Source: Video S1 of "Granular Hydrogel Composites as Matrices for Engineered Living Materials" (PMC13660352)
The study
The authors mix jammed, swollen polymer microgels with a light-crosslinkable polymer (methacrylated hyaluronic acid) and E. coli W3110 that constitutively express GFP. They examine how this matrix, and when it is crosslinked, affects bacterial growth, colony shape, stiffness and the spatial arrangement of cells.

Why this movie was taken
It belongs to the section on patterning cells before crosslinking. A single vertical line of very concentrated cells (9 × 10^10 cells/mL, nominally 12 mm long) was 3D printed into the centre of un-crosslinked composite precursor (0.7 wt % microgel, made in LB medium) in a cuvette filled to about half its height. Single panel, seen with a camera and zoom lens; no fluorescence imaging is described for this experiment, and the printed cells appear pale on a dark background. One image every 30 min for 24 h (49 frames); the printed clock runs from 00:00:00 to 24:00:00. Scale bar 1 mm. No light crosslinking was applied during filming.

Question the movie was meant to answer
Does the distribution of the bacteria in the un-crosslinked composite change over 24 h, and if so when, where and in what form?

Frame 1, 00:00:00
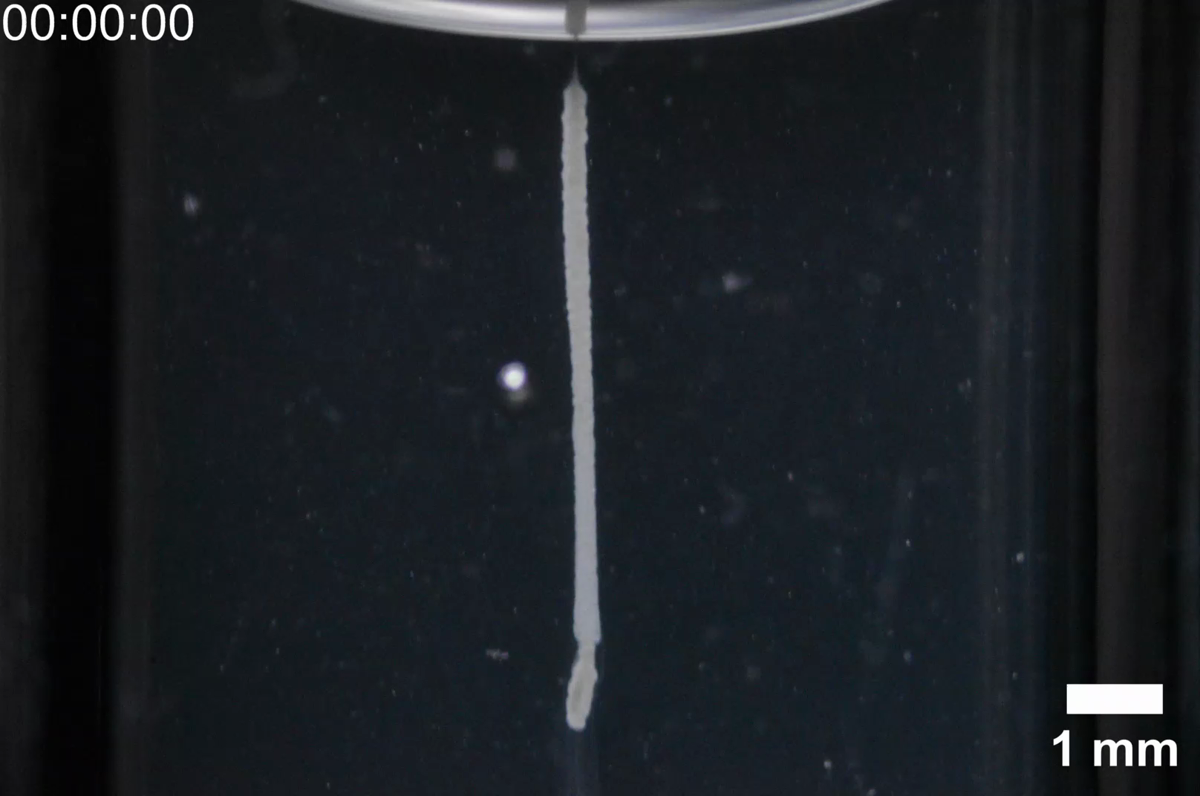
The system is a dense cord of E. coli W3110 held in jammed, swollen microgels, with uncrosslinked methacrylated hyaluronic acid and LB between them. The jammed particles yield as the nozzle passes, then re-solidify, so they can hold a printed line without crosslinking. Cells could still leave through the fluid between particles: in other jammed microgels swollen in LB, W3110 swims from pore to pore in hops broken by trapping (PMC6502825). At 9 × 10^10 cells/mL, the cord should quickly use up its local oxygen and probably its preferred nutrients, while fresh LB surrounds it and air meets the gel at the meniscus. The experiment asks whether growth, swimming or settling redistributes the cells over 24 h.

At the start, the bacteria are confined to the printed cord, about 0.25 mm wide and nearly 7 mm long. Packed cells scatter light, making the cord pale. Its sharp edges show no detectable spread, and the surrounding matrix stays dark, although sparse cells would not be visible. A much fainter, straight-edged streak continues below the kinked tip and out of view. It is probably the rest of the nozzle's path, carrying few cells, and could explain part of the shortfall from the nominal 12 mm. The fine taper beneath the meniscus is probably another trace of nozzle movement. GFP is not being imaged, so brightness reports scattering, not expression or viability.

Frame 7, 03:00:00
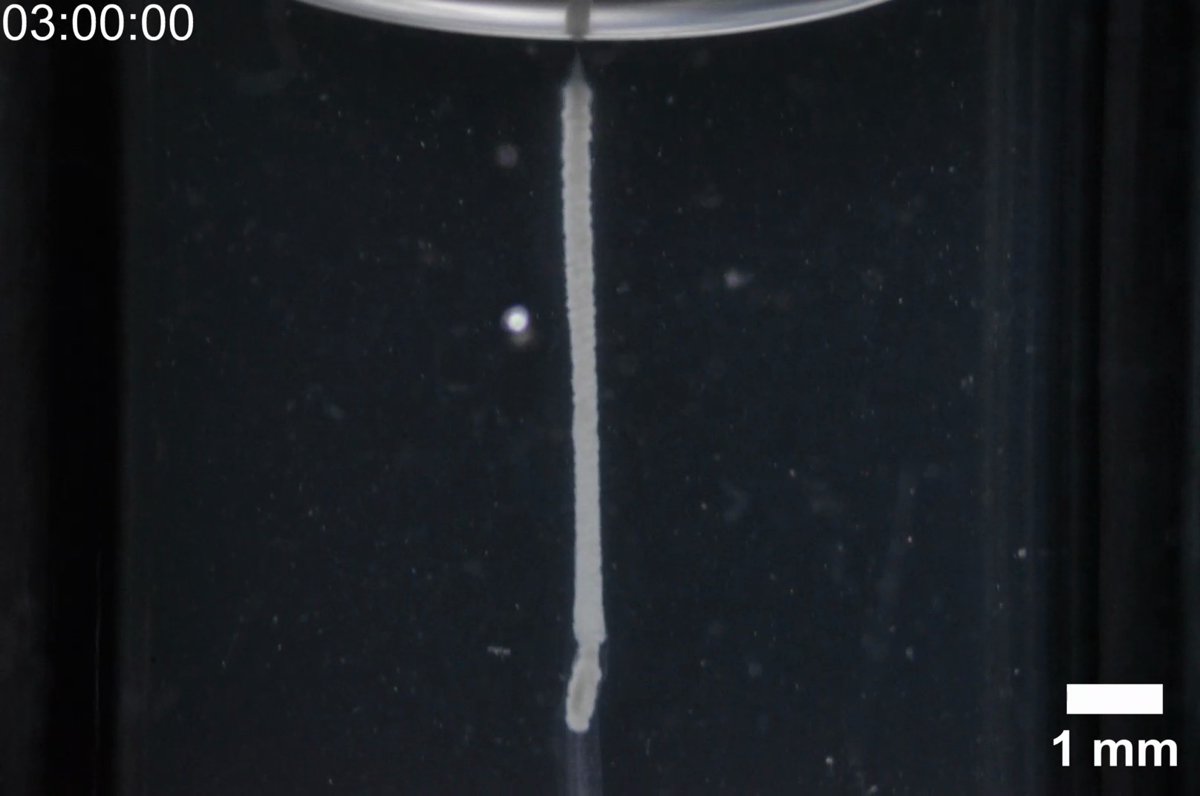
Most of the bacteria stay where they were printed, but the cord is beginning to loosen at its surface, and sparse cells below it are probably growing. Over three hours the cord widens by only a few hundredths of a millimetre, while its length and kinked lower end persist. From about 02:30 a very faint haze borders it, strongest along the upper part, and the taper beneath the meniscus looks slightly fuller. This could be the first cells swimming or growing into the fluid between microgels, but the signal is too weak to tell these apart.

The faint streak below the tip becomes roughly twice as bright while keeping its straight edges. Few cells spread through fresh LB could multiply there at once, which would explain why the streak changes so clearly. The cord itself expands little, which argues against rapid growth throughout it: its starting density already far exceeds what LB normally supports, so interior cells are probably starved of oxygen and nutrients.

The matrix is holding the pattern: there is no obvious sagging. A bright sphere, probably an air bubble, rises about 0.6 mm but steadily slows, consistent with the disturbed microgels regaining resistance, although bubble shrinkage could contribute.

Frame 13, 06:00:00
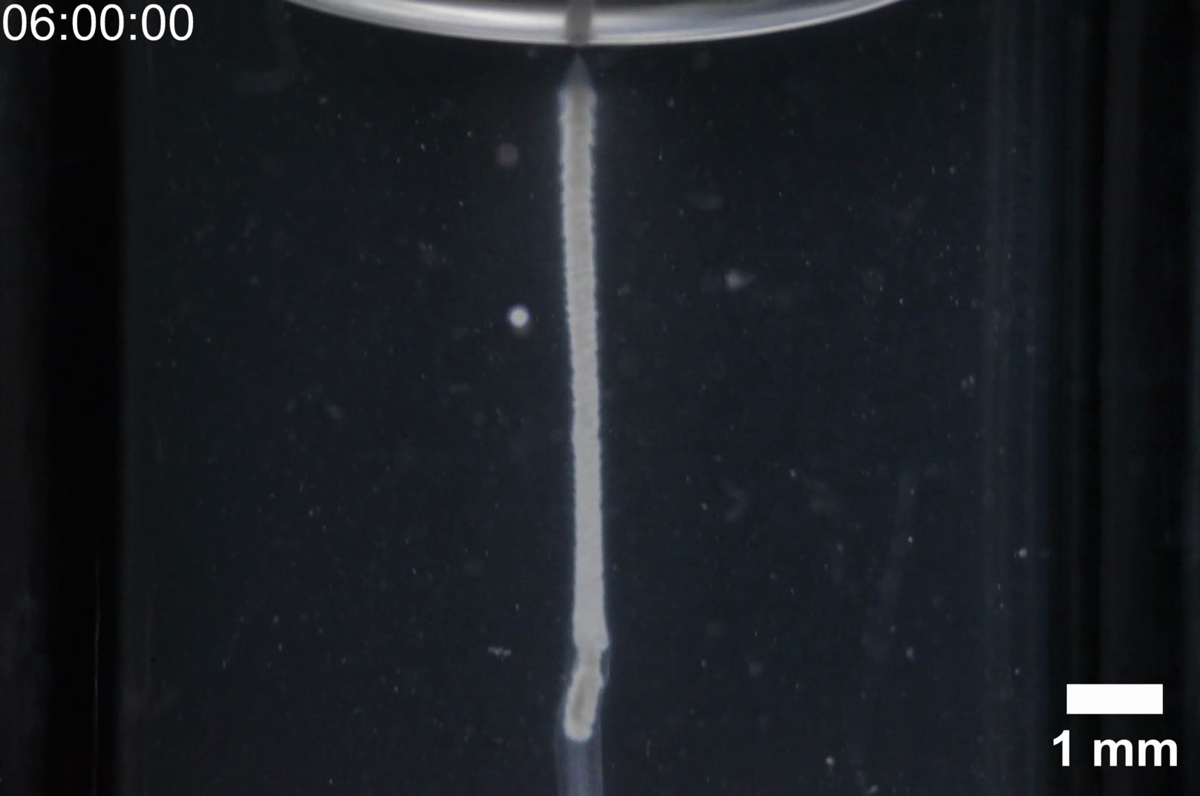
The bacteria are now leaving the cord along its whole length, although most remain in the printed line. A soft fringe strengthens from about 04:30 and hugs the cord within roughly 0.1 mm, clearest in its upper half. Beyond it, a very faint haze spreads from about 04:00 and by 06:00 reaches a little over 1 mm to either side. The dense core widens only slightly. Cells at the rim, which meet fresh LB and oxygen first, are probably multiplying and swimming into the fluid between microgels. Brownian drift would carry non-swimming cells only about 0.1 mm in this time, so swimming best explains the outer haze.

The faint edge advances at roughly 0.2 mm per hour. In another jammed-microgel packing, with a richer medium and added attractant, dense E. coli formed fronts moving about 1 mm per hour (PMC13674483). Here the pores may obstruct swimming more, few cells may be motile yet, or sparser swimmers farther out may go unseen.

The streak below the tip keeps brightening within its straight edges, as expected if sparse cells are growing in the nozzle's path. The kinked end and the tip both sink by about 0.1 mm while nearby specks barely move, so the dense lower cord is probably settling slightly in that path. The bubble shrinks almost in place as its gas dissolves, so the undisturbed matrix still resists flow.

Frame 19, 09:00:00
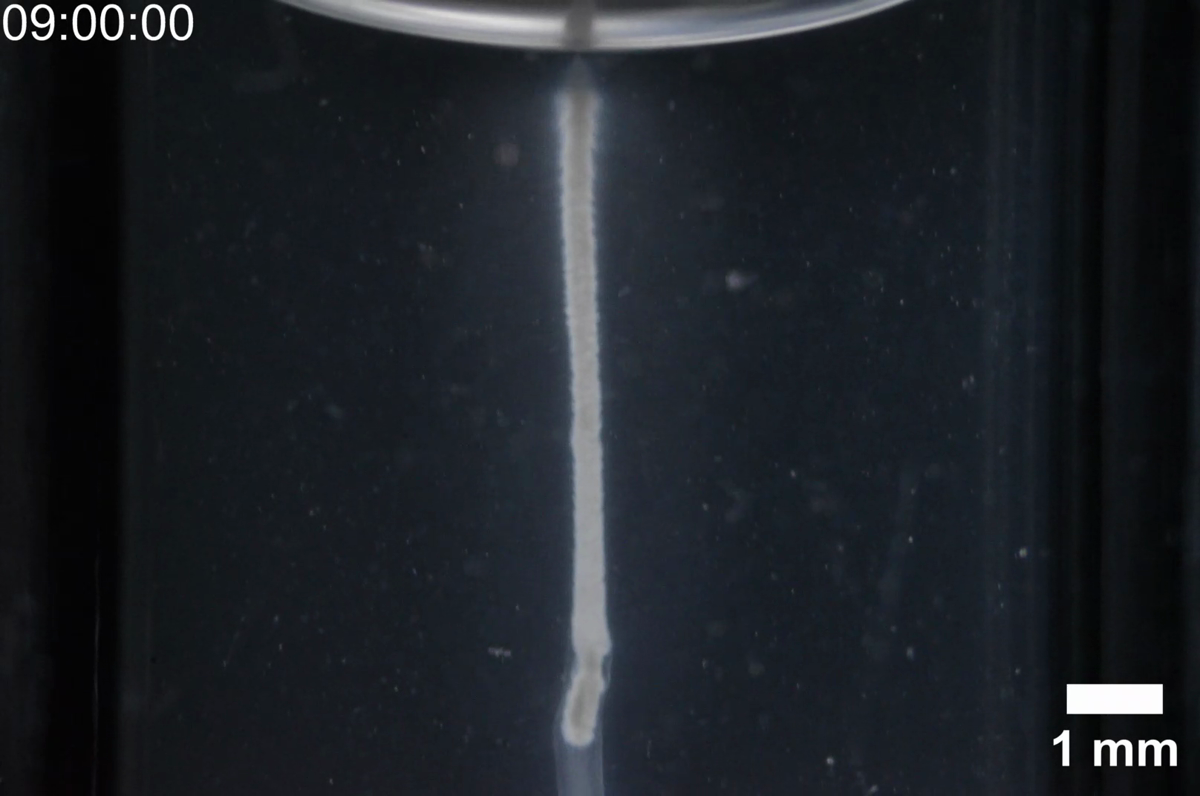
Bacteria keep spreading into the matrix, and the haze that first appeared in the previous interval is now plain beyond the cord's rim. By 09:00 its faint outer edge lies roughly 1.7 mm to either side, having advanced about 0.4 mm in three hours. The core widens by only a few hundredths of a millimetre, so a minority of cells probably escapes while most remain packed in place.

The haze more than doubles in strength at every depth, so brightening outpaces spread. That fits escaped swimmers multiplying in fresh LB until they scatter enough light, which also means the visible edge need not mark the true front. Specks near the cord stay put, which argues against bulk flow as the carrier. In another hydrogel, non-motile E. coli barely entered even after long growth (PMC4726332), which supports swimming as the way out.

The haze is about twice as strong just beneath the meniscus as elsewhere, but from the middle of the cord down to the kinked end it is fairly even. Oxygen entering from the air probably favours growth and motility at the top, perhaps with aerotaxis. The nearly equal reach at depth shows that cells spread there too, far from the air. The bubble disappears in place by 07:30, consistent with gas dissolving.

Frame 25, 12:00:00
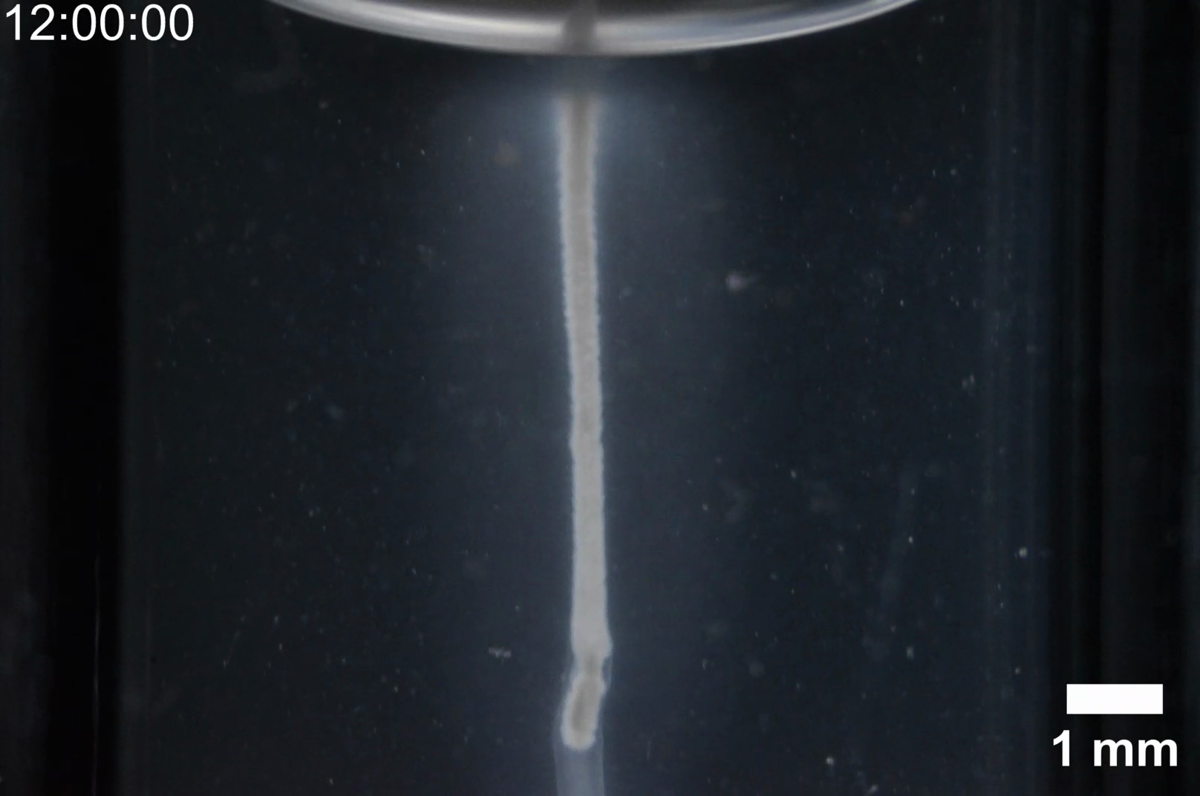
The escaped bacteria are now building up fastest around the upper cord, where a faint haze becomes a dense plume. It strengthens from about 10:30, and its signal roughly doubles over the interval. Lower down, including around the kinked end, the haze is only about half as strong but also brightens by more than half. The faint edge reaches a little over 2 mm to either side, only about 0.4 mm farther in three hours, so brightening still outpaces spread. That pattern fits cells multiplying in LB they have already entered, with swimming supplying the outward reach.

Oxygen from the meniscus is the likeliest reason for the top-heavy density: respiring cells near the air would intercept it, leaving deeper cells to slower anaerobic growth. Aerotaxis could add to this. The outward reach is nearly the same at all depths, so oxygen seems to affect how many cells accumulate more than how far they spread so far. The dark gap beneath the meniscus may be empty or shaded by its curved surface.

The core widens only slightly and nearby specks stay fixed, so the matrix still holds the line without bulk flow. The upper core dims, but cell loss cannot be told from shading or overlying haze.

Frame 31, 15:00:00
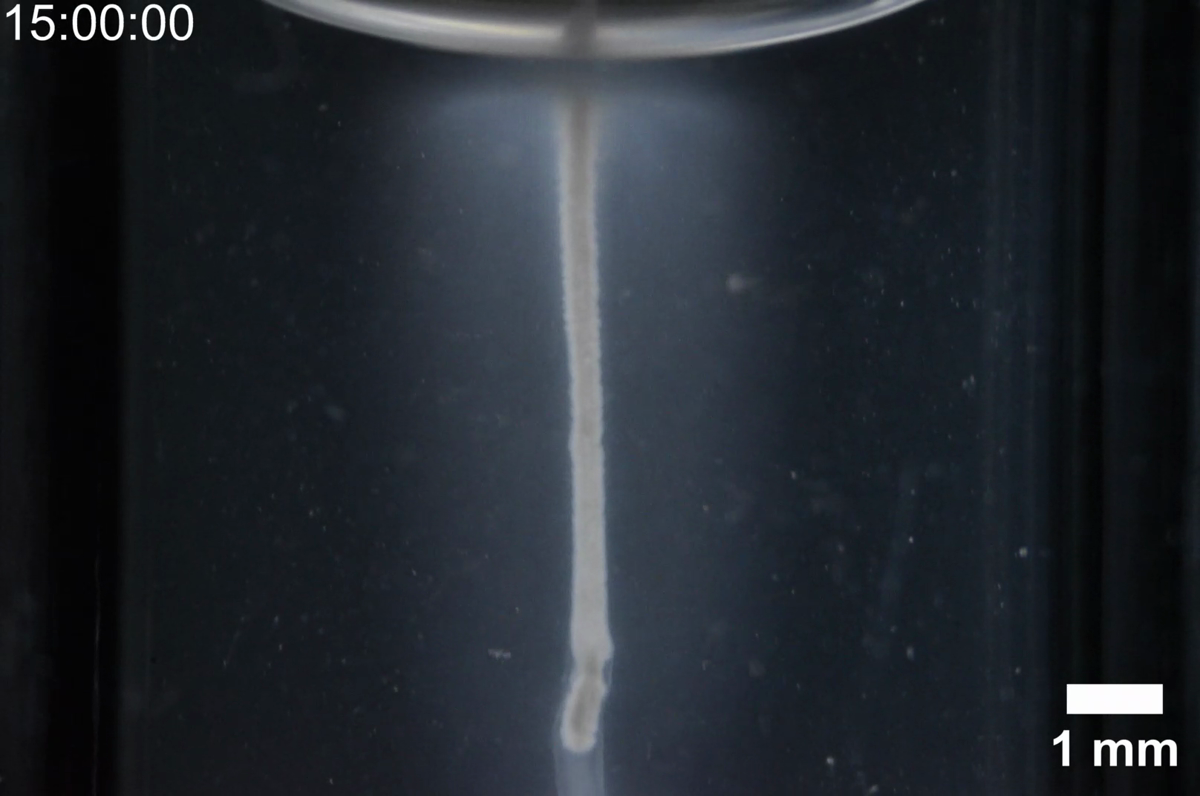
The escaped bacteria are now concentrating in a shallow layer under the air surface while the plume keeps widening. From about 13:30 the top of the plume flares sideways, and by 15:00 it forms a cap with a fairly crisp upper edge, about 0.4 mm below the meniscus, its bright part reaching roughly 1.6 mm to either side. This strengthens the case for oxygen: cells near the air can respire and grow faster, and aerotaxis probably gathers more there. Growth and attraction would look alike here, and the dark gap above may still be meniscus shading, so the crisp edge could be partly optical.

The outermost haze reaches about 2.4 mm, again only 0.3 to 0.4 mm farther in three hours. Deeper down, the haze around the rest of the cord and its kinked end goes on brightening, so cells far from the air still spread and build up, only to lower density, perhaps through anaerobic growth.

The core's width hardly changes and specks beside it move by less than about 0.02 mm, so bacteria are redistributing through a matrix that is scarcely flowing.

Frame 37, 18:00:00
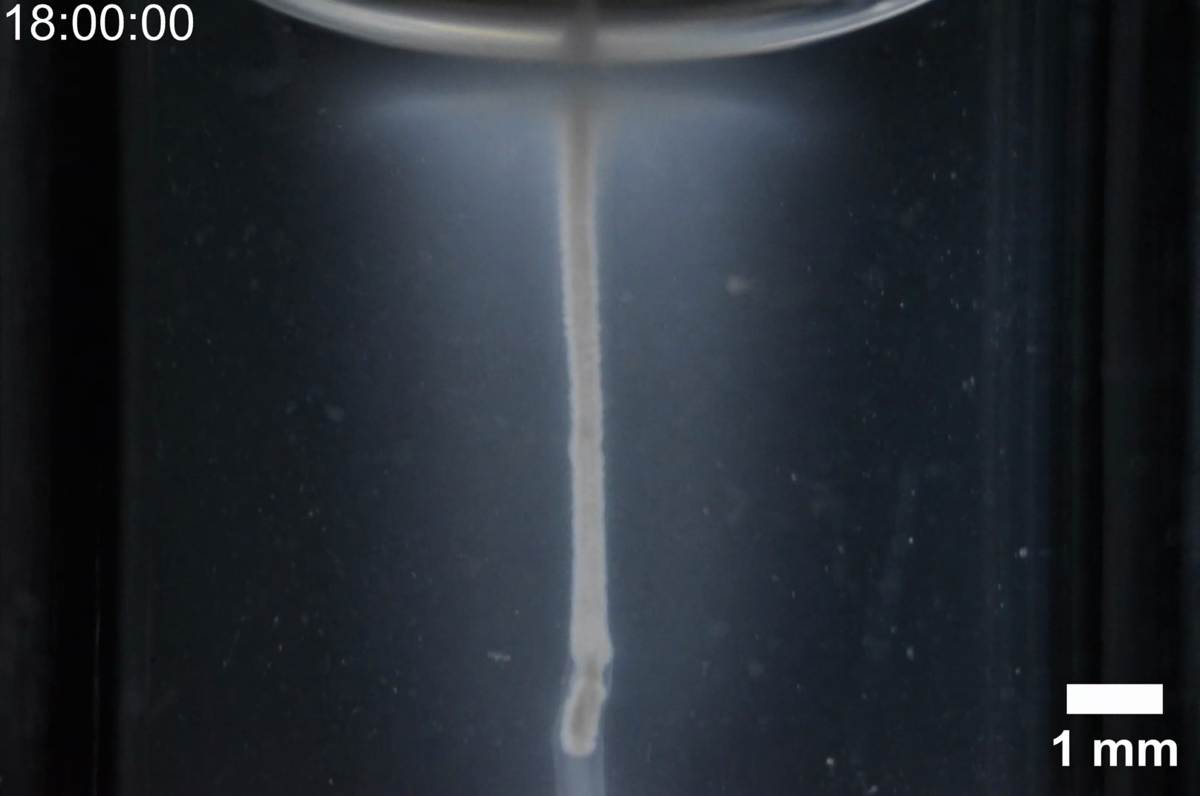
The bacteria are now spreading fastest sideways, just beneath the air surface, so the plume is becoming T-shaped. The bright cap reaches about 2.3 mm to either side, up from roughly 1.6 mm, advancing steadily at a little over 0.2 mm per hour. The deeper plume widens more slowly, at about 0.14 mm per hour, while it also brightens. Oxygen is probably limiting: dense respiring cells use it up within a short distance of the air, leaving a shallow aerated layer where cells at the advancing edge also meet unused LB. In a dense E. coli suspension in a capillary, cells more than about 2 mm from the air stopped swimming (PMC4726332), so an oxygen-poor depth is plausible here. Growth, swimming and aerotaxis could all drive this advance. Buoyancy is unlikely, since E. coli is denser than its medium. Specks in the gel sink by only about 0.01 to 0.03 mm and hardly move outward, which argues against surface-driven flow.

Around the top of the cord, a dull haze thickens within the dark gap above the cap. This suggests that at least part of the gap holds shaded cells, so the cap's crisp upper edge need not be the population's true limit.

Haze also thickens slowly around the kinked end, but the core keeps its shape: most printed cells still appear to be held in place.

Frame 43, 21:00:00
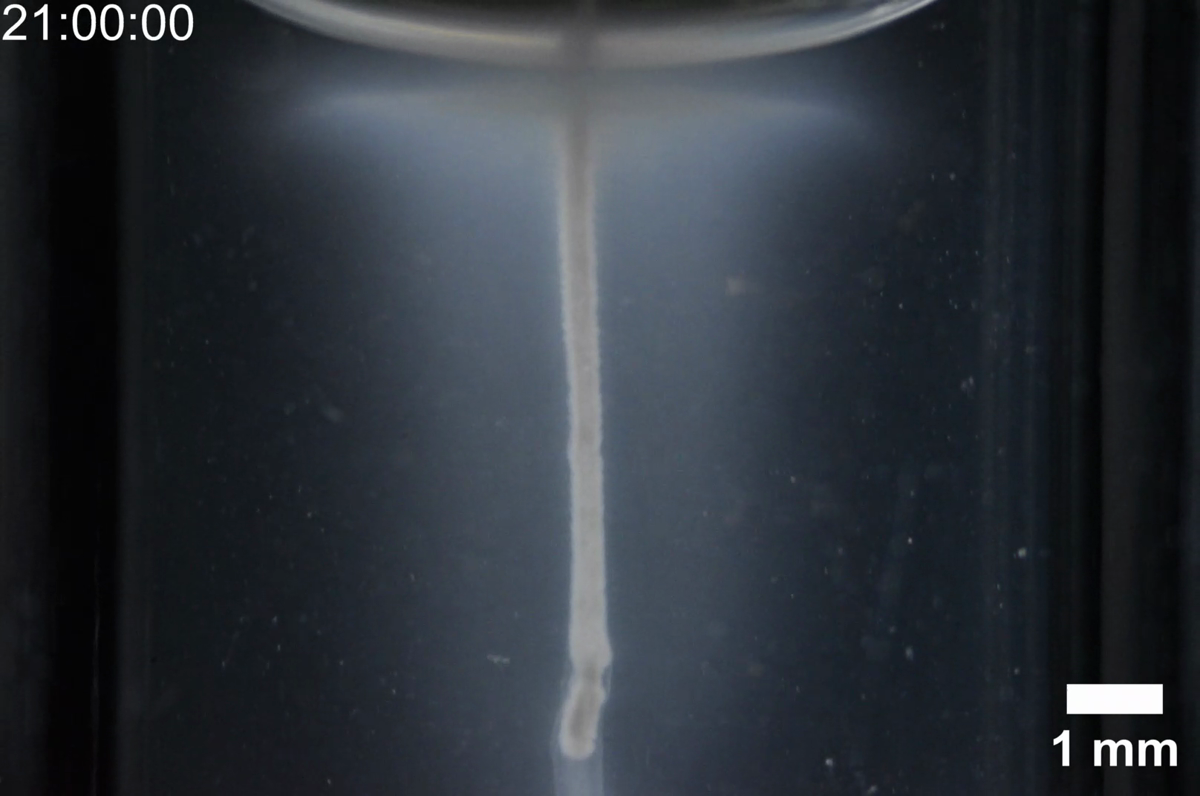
The bacteria are still advancing fastest in the shallow layer beneath the air surface. The bright cap now reaches about 3 mm to either side, up from 2.3 mm, still moving at a little over 0.2 mm per hour. Its speed is essentially unchanged, so the front neither accelerates nor slows. A steady front is what cells would give if they kept swimming and dividing at the edge of unused LB. The outer arms stay thin as they extend, which fits oxygen supplied from above and used up within a short depth.

Near the cord, the cap turns duller and thicker while its outer arms stay brighter. Heavy crowding or shading by the overlying cells could cause this, so the dimming need not mean fewer cells.

Deeper down, the haze widens at roughly 0.1 mm per hour and thickens into a broad column around the whole cord, including the kinked end, suggesting that cells spread and grow there too, probably with little oxygen. The core keeps its shape, and specks near it sink by only about 0.02 mm: the matrix keeps most printed cells in place while a mobile population escapes through it.

